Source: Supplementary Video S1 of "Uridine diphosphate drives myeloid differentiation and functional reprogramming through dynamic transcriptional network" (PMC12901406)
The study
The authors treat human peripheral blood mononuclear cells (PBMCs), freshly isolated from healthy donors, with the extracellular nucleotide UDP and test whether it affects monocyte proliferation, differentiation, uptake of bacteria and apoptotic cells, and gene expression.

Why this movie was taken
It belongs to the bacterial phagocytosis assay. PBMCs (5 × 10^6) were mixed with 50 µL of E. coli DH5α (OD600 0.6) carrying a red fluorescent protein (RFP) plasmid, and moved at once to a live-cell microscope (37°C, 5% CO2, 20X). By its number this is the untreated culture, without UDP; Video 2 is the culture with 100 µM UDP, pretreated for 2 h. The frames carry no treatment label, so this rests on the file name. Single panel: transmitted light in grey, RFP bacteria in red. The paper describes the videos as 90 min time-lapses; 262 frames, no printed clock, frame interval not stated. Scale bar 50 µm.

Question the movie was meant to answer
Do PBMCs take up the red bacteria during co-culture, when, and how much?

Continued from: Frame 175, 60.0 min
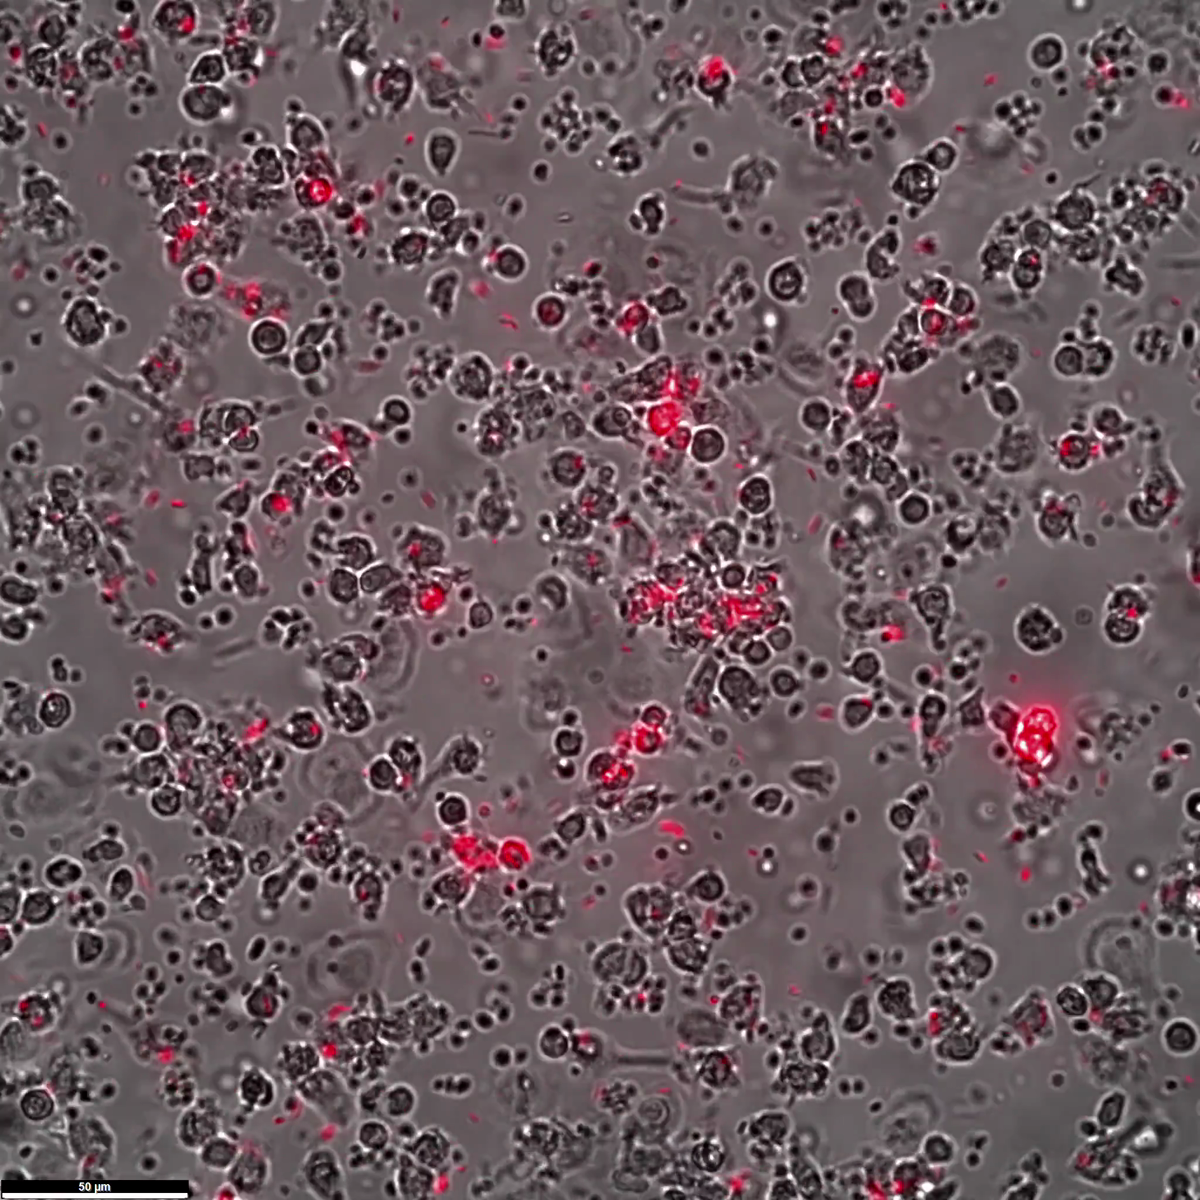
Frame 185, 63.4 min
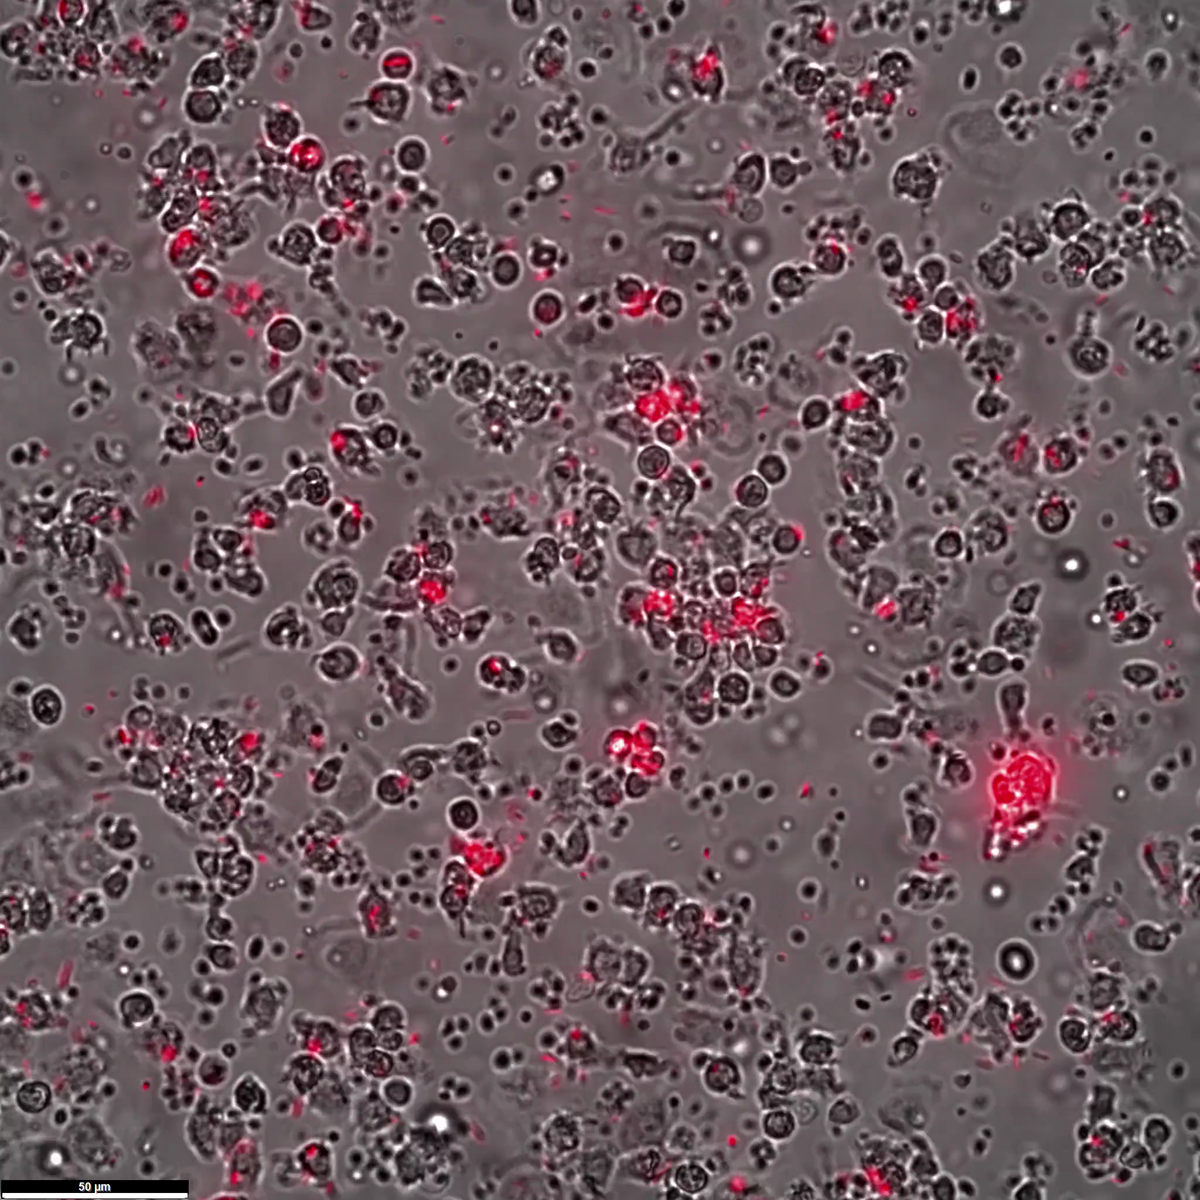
The bacteria-laden assembly near the right edge is growing and still mobile, so it is probably both recruiting cells and slipping along its attachment. Streaks of RFP drift nearby at 60.7 and 61.0 min and are gone by 61.7 min, when the body looks larger and more lobed; they may have joined it or passed by. By 63.4 min it has shifted about 15 µm onto the place where the granular cell lay, and ends in an RFP-bearing tail. That cell may have been covered, displaced or loaded with bacteria, so its role as a tether is now uncertain.

Elsewhere, loose groups close up: the ruffled RFP-filled cell below and left of the central aggregate no longer has its smaller bright partner by about 61.7 min, and the RFP-bearing cells below the aggregate draw into a tight rosette, suggesting reversible adhesion. The ruffled cell's own load persists as partners change, so it is not simply a heap of coated cells.

Right of the aggregate, the RFP-bright clump moves several micrometres and by 63.4 min sits between a thin cell and a granular one, which is poised to capture it. The candidate cell at upper left moves about 10 µm with its RFP apparently still inside its outline, consistent with uptake or firm binding. No engulfment can be followed.

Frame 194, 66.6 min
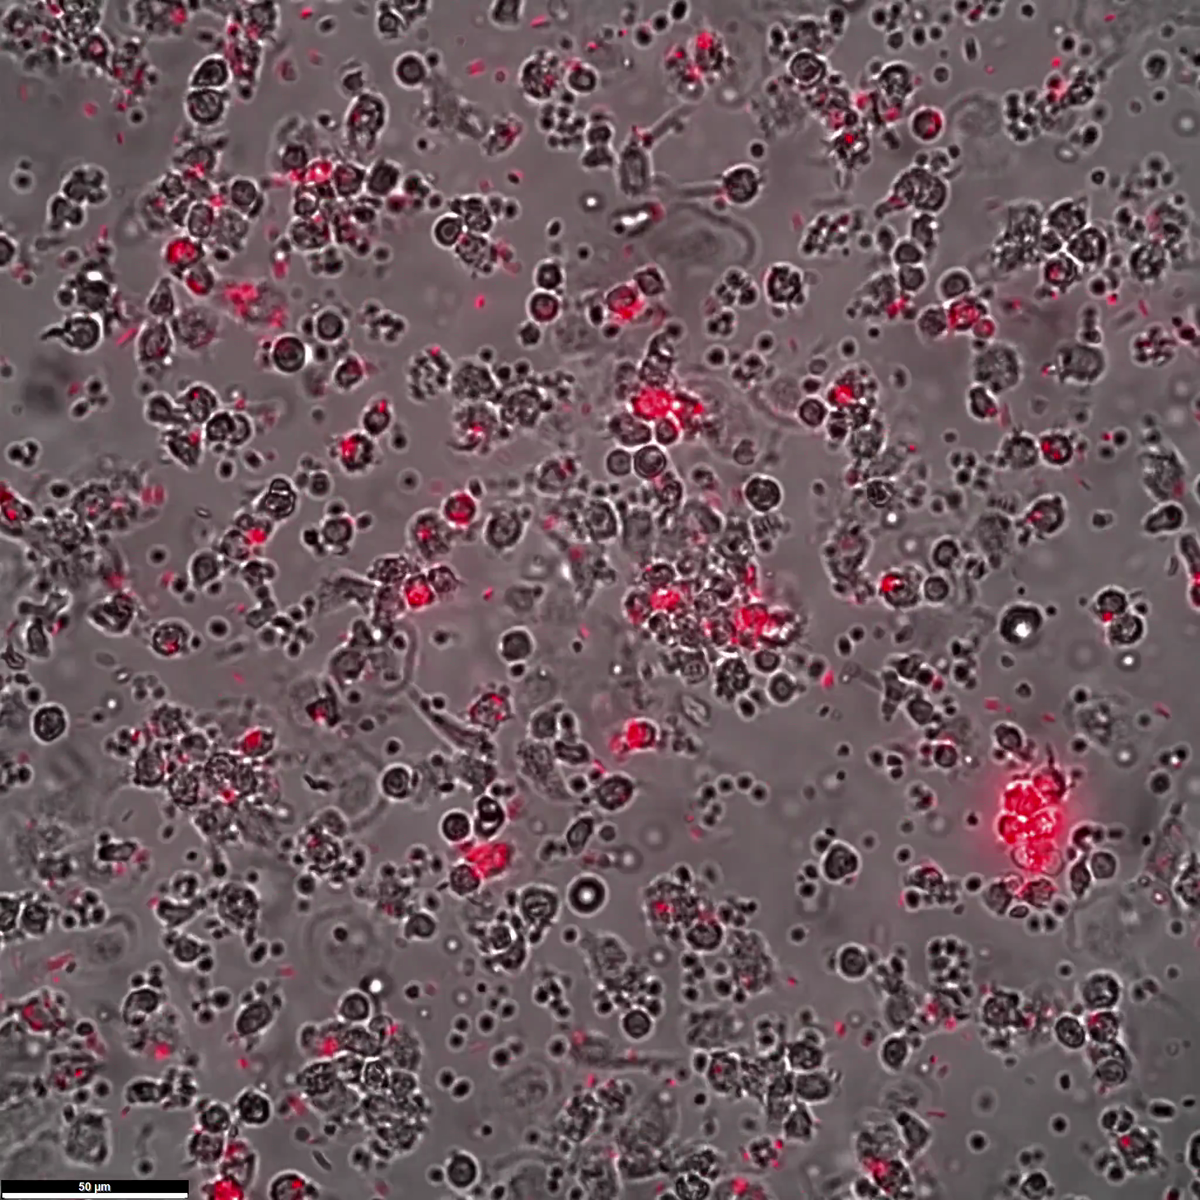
One granular cell now makes the clearest capture so far. Right of the central aggregate, the RFP-bright clump, about 4 µm across and probably several bacteria, touches a granular, ruffled cell at about 63.8–64.1 min. It then travels with that cell, first at its rim, and by 66.2 min overlaps the inside of its outline. A phagocytic cup closing around the clump would look like this, as would a clump carried onto the cell's upper surface, so capture is clear and engulfment only likely.

The large assembly near the right edge is growing by cell-to-cell attachment. From 64.1 min pale cells with little RFP sit against its tail, and by 66.6 min it has lengthened into a lobed mass with sparsely labelled cells at its lower end and RFP in their contacts. Many of its cells show RFP outlines around darker interiors, which favours surface coating over filled phagosomes.

The rosette below the central aggregate loses most of its RFP-bearing cells by about 65.5 min, so its closing up was temporary. An RFP-bright cell beside the aggregate at 64.8 min is gone by 65.5 min: arrival does not guarantee capture. The ruffled cell below and left of the aggregate keeps its load. The upper-left candidate weakens, because its RFP now lies as a patch among clustered cells.

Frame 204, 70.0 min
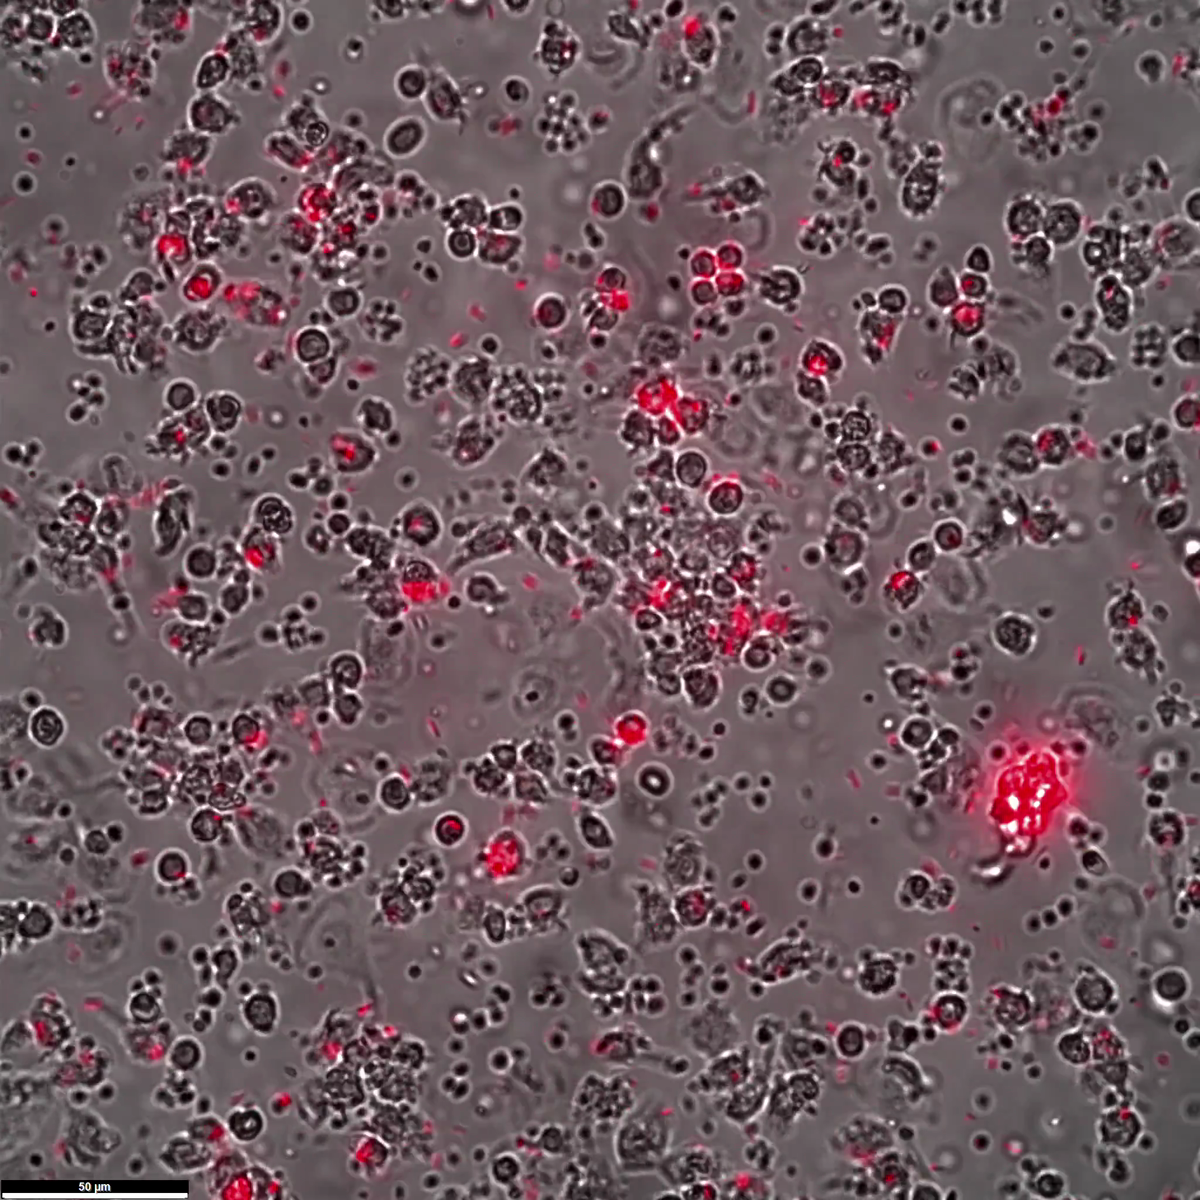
The large assembly near the right edge is exchanging loosely attached cells and compacting around its bacteria-rich core, while a slender tether takes the strain. The sparsely labelled cells at its lower end are mostly gone by 69.0 min, so I overstated its growth by attachment. From about 67.6 min a thin, flexible process some 20–25 µm long trails from that end and swings from side to side, probably a stretched cell that still anchors the raft against flow. The core broadens, lengthens again by 69.3 min, then becomes a dense body with less distinct cell outlines by 70.0 min. Cells probably rolled over one another or lifted, since the brightening is too fast for bacterial growth.

Delivery by drift continues: four round cells sharing RFP appear together above the central aggregate between 69.3 and 70.0 min.

Right of that aggregate, the granular cell keeps its captured clump throughout. The clump stays toward one side, usually within the cell's outline, while the cell rounds, stretches against a neighbour and shifts. It is firmly held, but its off-centre place suits a clump on the surface as well as a new phagosome. Below and left, the ruffled cell stands largely alone by about 69 min, with mottled RFP and darker gaps, which looks more like a loaded phagocyte than a cluster. No engulfment can be followed.

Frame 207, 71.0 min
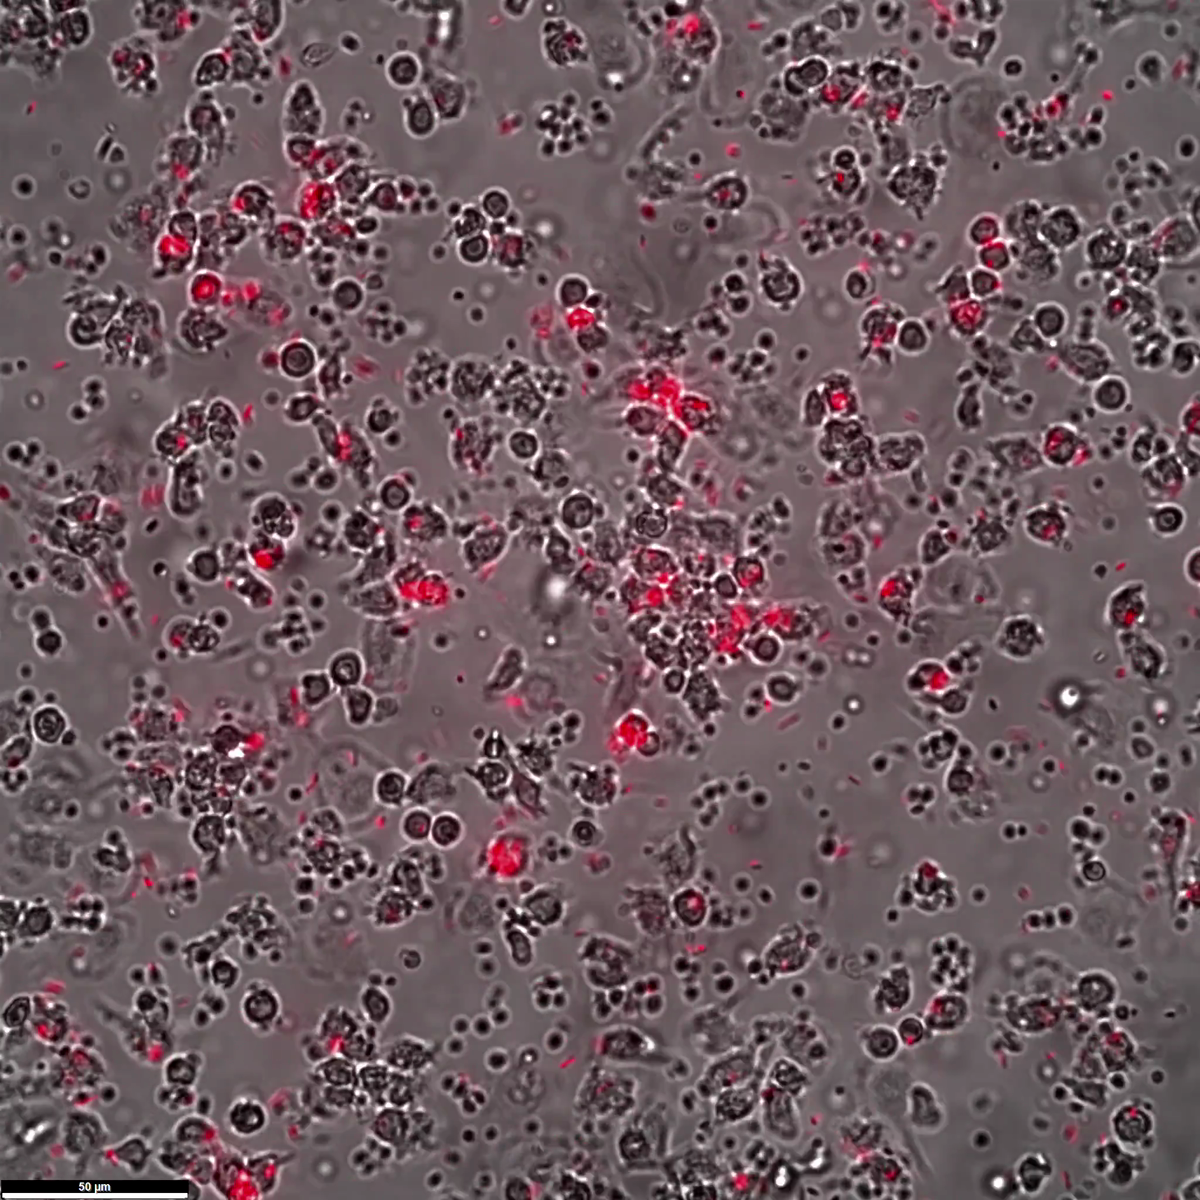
The large bacteria-laden assembly near the right edge has lost its hold altogether. It is present at 70.0 min and gone by 70.3 min, leaving a few free rods and sparsely labelled cells. Digestion or bacterial death could not clear so much RFP that fast, so the raft was probably swept away or lifted off whole once its tether gave way; the thin process has gone with it. Its compaction may have reflected weakening contact with the surface rather than consolidation, and no resident cell visibly kept its load. The four-cell RFP group above the central aggregate also leaves by 70.3 min.

The holders stand out against this. The ruffled cell below and left of the aggregate and the granular cell to its right both keep their RFP as the raft is lost. In the granular cell the clump remains toward one edge at 71.0 min, so it has not clearly moved inward. An irregular cell above and right of the aggregate moves about 10 µm against a cell cluster while its compact RFP stays within its outline, which is equally consistent with internalised or firmly bound bacteria. The central aggregate keeps its patches, and no engulfment can be followed.

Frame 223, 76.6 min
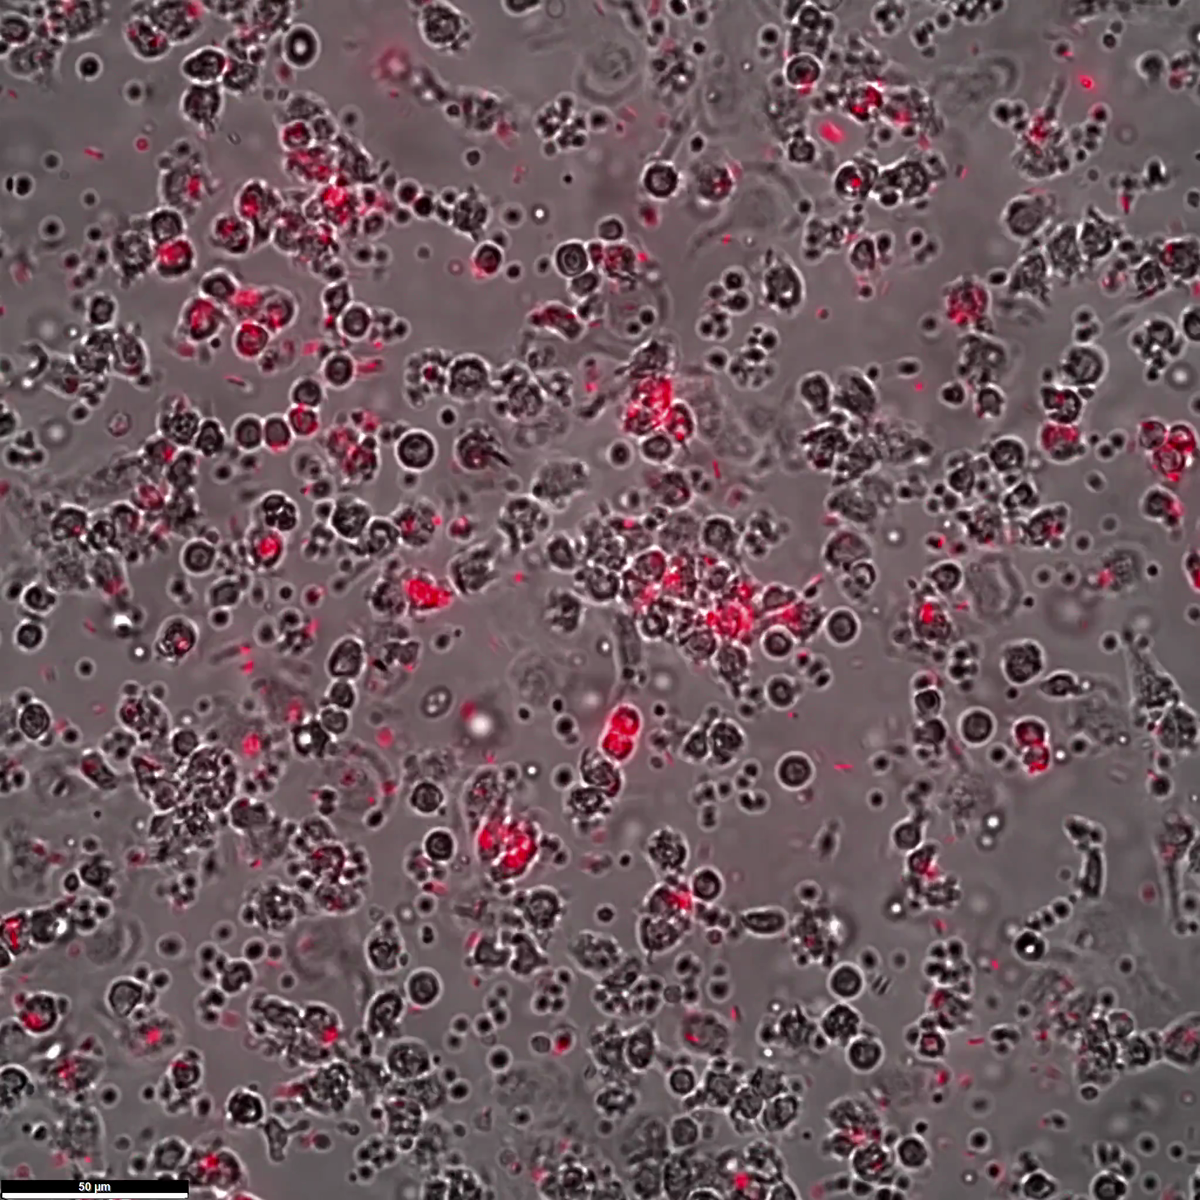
The culture is sorting into a few hubs that hold their bacteria and a mobile population that exchanges around them. The central aggregate, the group above it, a compact RFP body to its left and the ruffled cell below and left of it stay in place while pale neighbours come and go, so these bacteria are probably bound by adherent cells or already taken up by them.

Right of the aggregate, the granular cell still carries the clump it caught at about 64 min. The clump stands at the cell's rim at 71.7 min and lies within its upper half by 74.5–76.6 min, while the cell shifts and changes shape. Inward transport would look like this, but so would rotation.

Below the central aggregate, a patch beside a round cell becomes, by 72.1 min, two touching round bodies lit across their faces, and they persist through 76.6 min. The change is quick enough for rotation or an arriving coated cell to explain it.

At upper left, one bright round cell is joined by others until several RFP-bearing cells touch, consistent with bacteria-mediated or platelet-mediated adhesion.

The irregular cell above and right of the aggregate, one of my candidates, no longer shows its bright RFP after about 72 min. So abrupt a loss means detachment or departure, not digestion. No engulfment can be followed to closure.

